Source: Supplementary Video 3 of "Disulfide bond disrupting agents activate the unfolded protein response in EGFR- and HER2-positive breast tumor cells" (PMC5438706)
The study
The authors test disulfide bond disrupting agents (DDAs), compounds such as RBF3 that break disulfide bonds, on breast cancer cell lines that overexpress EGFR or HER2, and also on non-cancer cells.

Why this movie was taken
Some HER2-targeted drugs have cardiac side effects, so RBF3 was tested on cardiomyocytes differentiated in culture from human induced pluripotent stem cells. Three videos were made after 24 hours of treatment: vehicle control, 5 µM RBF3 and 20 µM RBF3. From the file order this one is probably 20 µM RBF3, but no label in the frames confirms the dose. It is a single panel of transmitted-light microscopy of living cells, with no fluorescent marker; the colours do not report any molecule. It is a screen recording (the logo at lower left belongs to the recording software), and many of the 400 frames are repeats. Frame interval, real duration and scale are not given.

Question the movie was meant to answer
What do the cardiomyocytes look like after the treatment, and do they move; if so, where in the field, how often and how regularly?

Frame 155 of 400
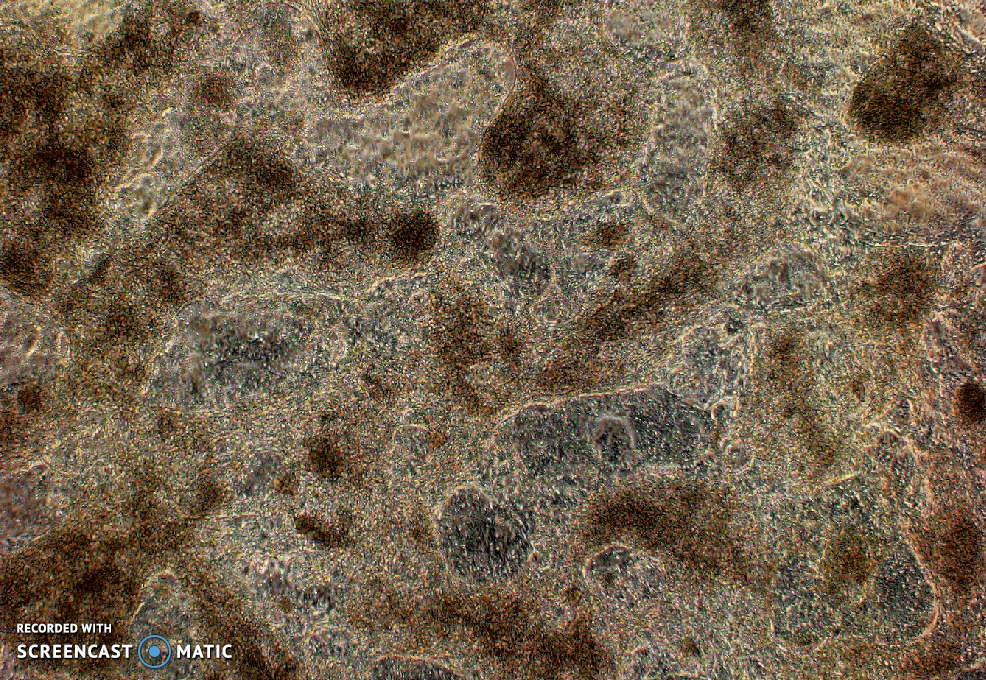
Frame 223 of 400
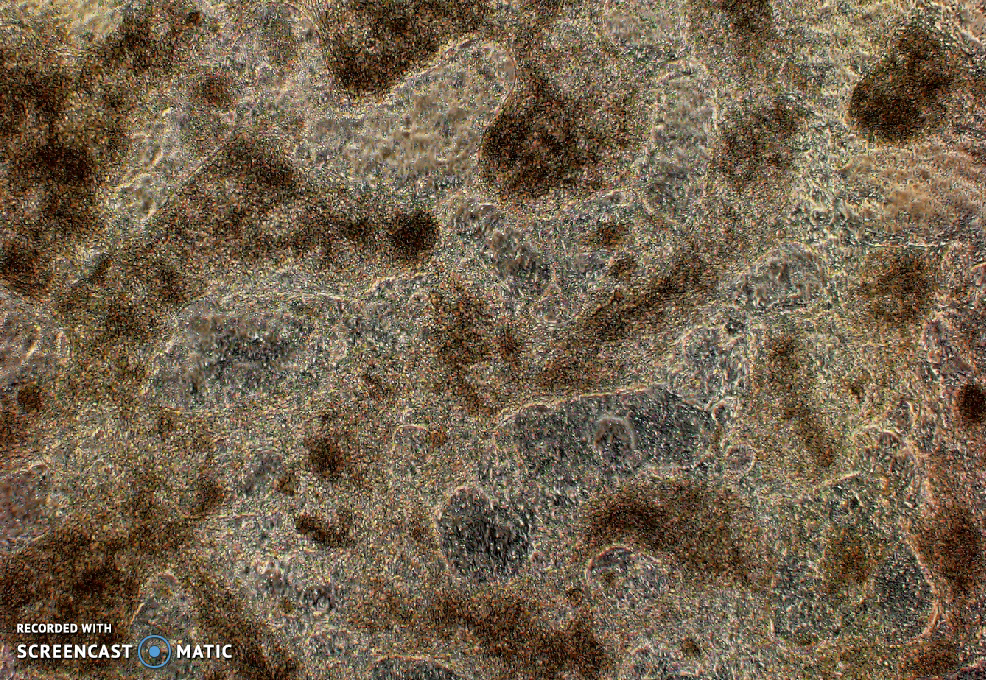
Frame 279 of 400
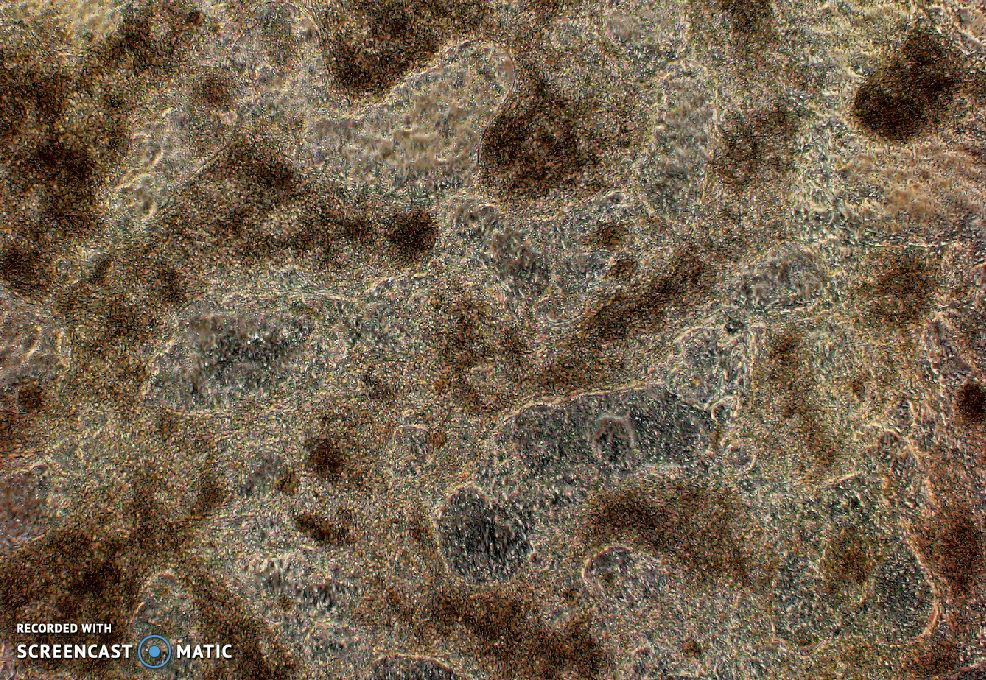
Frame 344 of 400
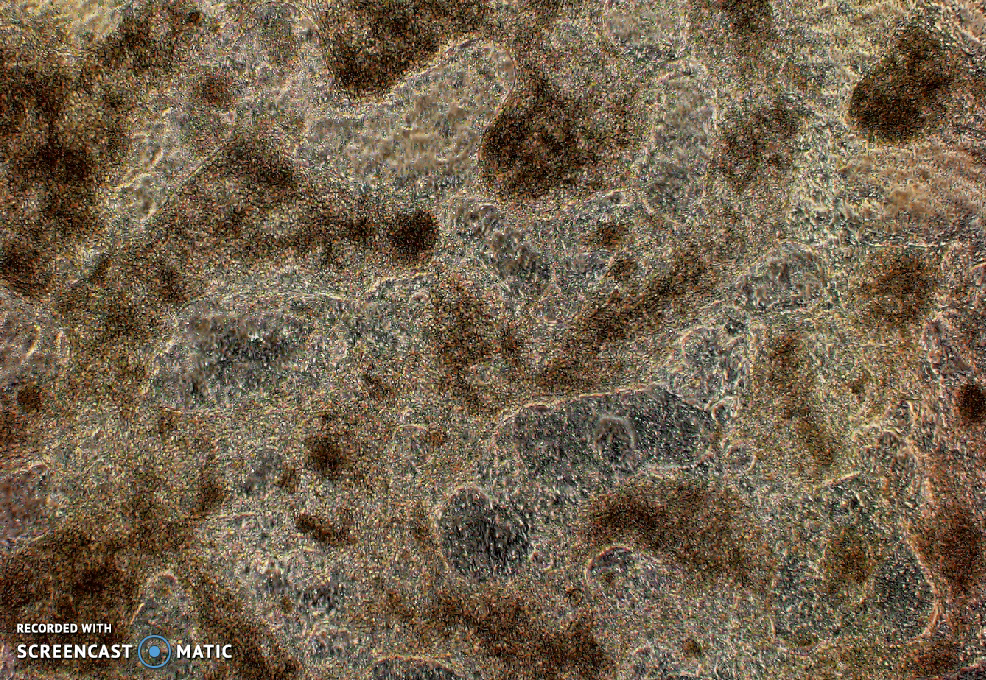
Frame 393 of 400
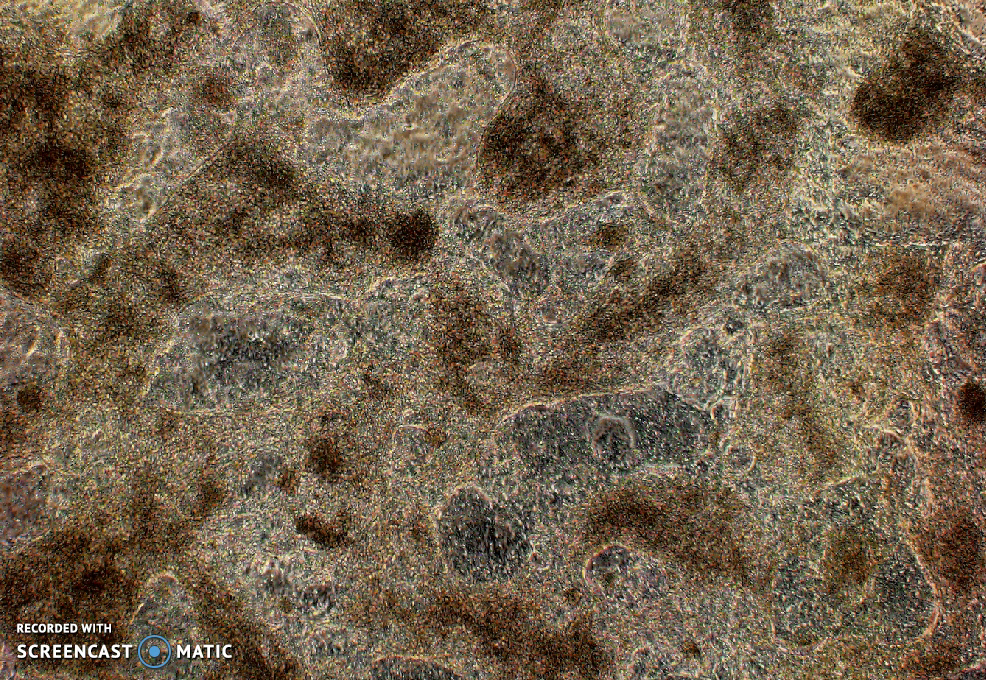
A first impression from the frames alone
The centre starts with the edge or soon after, often before the band that lies between them. The band follows the edge by about 4 to 6 frames, but the mound, farther away, starts each group about 0 to 1 frame after the edge and later beats about 0 to 5 frames after it. A single wave passing from edge through band to mound cannot reach the mound first. The edge may therefore not drive the centre by that path. A third source could feed both, a faster path could bypass the band, or the mound could be answering the previous edge beat almost a full cycle late. The last option would also change how the missed beat is read. The band's lag could also be mechanical, because thick tissue may be towed late.

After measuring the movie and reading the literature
Centre seems to answer the previous edge beat
In this one sheet of cultured human heart cells the centre seems to start with the edge, but following the motion along the tissue points to one slow wave that takes most of a beat to arrive and fails on about every fourth beat.

The first reader noticed that the centre of this heart-cell sheet contracts almost together with the edge, although the band between them contracts later. It argued that a single wave from edge through band to centre is impossible.

What this needs and lacks comes first. No voltage or calcium was recorded, so electrical conduction is untested. My strongest-looking statistic, shorter delay after longer rest, is what chance would give (p=0.81) and is withdrawn; beat-by-beat jitter shows no coupling from edge to band beyond their shared period (p=0.67) and only weak coupling elsewhere.

The timing is partly as described. The edge beats every 17.3 frames and the band follows 22 of 22 times. The centre beats in threes. At the lower-centre patch (352,480) the lag to the nearest edge beat runs 0.2, 2.5, 5.2 and repeats almost exactly in three groups, which is the reader's pattern. At the dense mound (485,325) the beats are instead slightly early, 12 of 12. Site names are my matching.

The inference does not hold from about frame 105, because it pairs the centre with the wrong edge beat. Along the tissue, contraction forms one unbroken slope from band into mound and on to (352,480), which trails the mound by a steady 4.8-6.2 frames. Edge beat 168.5, for example, passes the band at 171.75-176.5, the mound at 181.25 and the far diagonal strip at 187. In total 12 of 12 mound beats have a band beat 7-11 frames earlier, in a range stable across 27 of 27 settings. Of 15 completed edge beats, 11 carry through and 4 stop near x450-485. The mound thus seems to answer the edge beat of 12-17 frames before, an option the reader had listed. Growing lag followed by a dropped beat is a 4:3 Wenckebach-like pattern. Simulated stationary patches did not produce the slope.

Limits: one field, about four groups. Before frame 90 the order is reversed at the lower mound, so another route may have operated. A lower-left wave meets this one near (320,490), and the slope to the upper dark mound is broken. Contraction order can differ from electrical order in such sheets (PMC7511828).

Vehicle shows similar grouping; 5 uM does not convincingly. The paper, including Figure 7 and the supplement, reports only unchanged appearance and rate. Wenckebach group beating is long known (PMC11604727), so I rate this a new case of a known kind.

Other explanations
1. Lower-left route drives the centre (0.06). A regular wave also arrives at (290,520) and meets the other near (320,490). Against it after frame 170: (352,480) keeps a steady 4.8-6.2 frames behind the mound, but 11-17 behind (290,520). Before frame 90 the slope is reversed, so a route from below may then have operated; its source was not traced.
2. Third source or fast bypass (0.04): predicts a gap or reversed slope between band and mound; none is seen from about frame 105. A hidden path of equal delay is not excluded. The direct line through (240,350) shows weak, disordered motion.
3. Independent mound pacemaker (0.02): a free 23-frame rhythm gave a delay SD as small as observed in 0 of 3000 runs; a pacemaker locked to the edge is harder to exclude.
4. Band towed late (0.02): the band shows its own converging, travelling contraction.
5. Repeated frames or smoothing (0.01): duplicates removed, 27 of 27 settings agree.
6. Reader meant another patch. (352,480) fits its numbers and is downstream of the mound. The upper dark mound (560,160) also beats in threes, but a jump near (648,164) breaks the slope; for that patch the delayed-wave reading is not shown.

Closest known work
Nearest, opened: PMC7511828 (passages), motion vectors with field potentials in hiPSC cardiomyocyte sheets. Same: label-free mapping of contraction spread. Differs: no Wenckebach grouping in the passages read; contraction began at several sites although excitation ran one way, which is the main caution here.
PMC11604727 (opened passages): Luciani 1873 group beating in frog heart, Wenckebach periodicity. Same phenomenon; whole heart.
PMC4585316 (opened passages): slow conduction in murine stem-cell cardiomyocyte strands; conduction block not observed.
PMC4452796, PMC5644204, PMC10915086 (keyword reads): no Wenckebach match.
PMC8485820 and PMC10848609 (openings in search only): clinical intra-Hisian Wenckebach; 4:3 in the former.
Left as new: a beat-by-beat contraction map of such a pattern, with its stopping place, in a plain video of one hiPSC sheet. Nine title-and-abstract searches found no such map; that is a limited search.

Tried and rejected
Rest-delay correlation: expected by chance (p=0.81), withdrawn. Jitter coupling: absent for edge to band (p=0.67), weak elsewhere. Windowed tracking favours forward order, so it is not used alone. Single-frequency phase maps: half-cycle ambiguity. Patch leakage: simulated, makes no slope but does make antiphase borders. Global drift about 0.1 px. Upper dark mound as part of the same wave: slope broken. 5 uM repeat: 6 of 33 blocks, not convincing. Seconds or micrometres: not available. Drug effect: untestable with one field per dose.

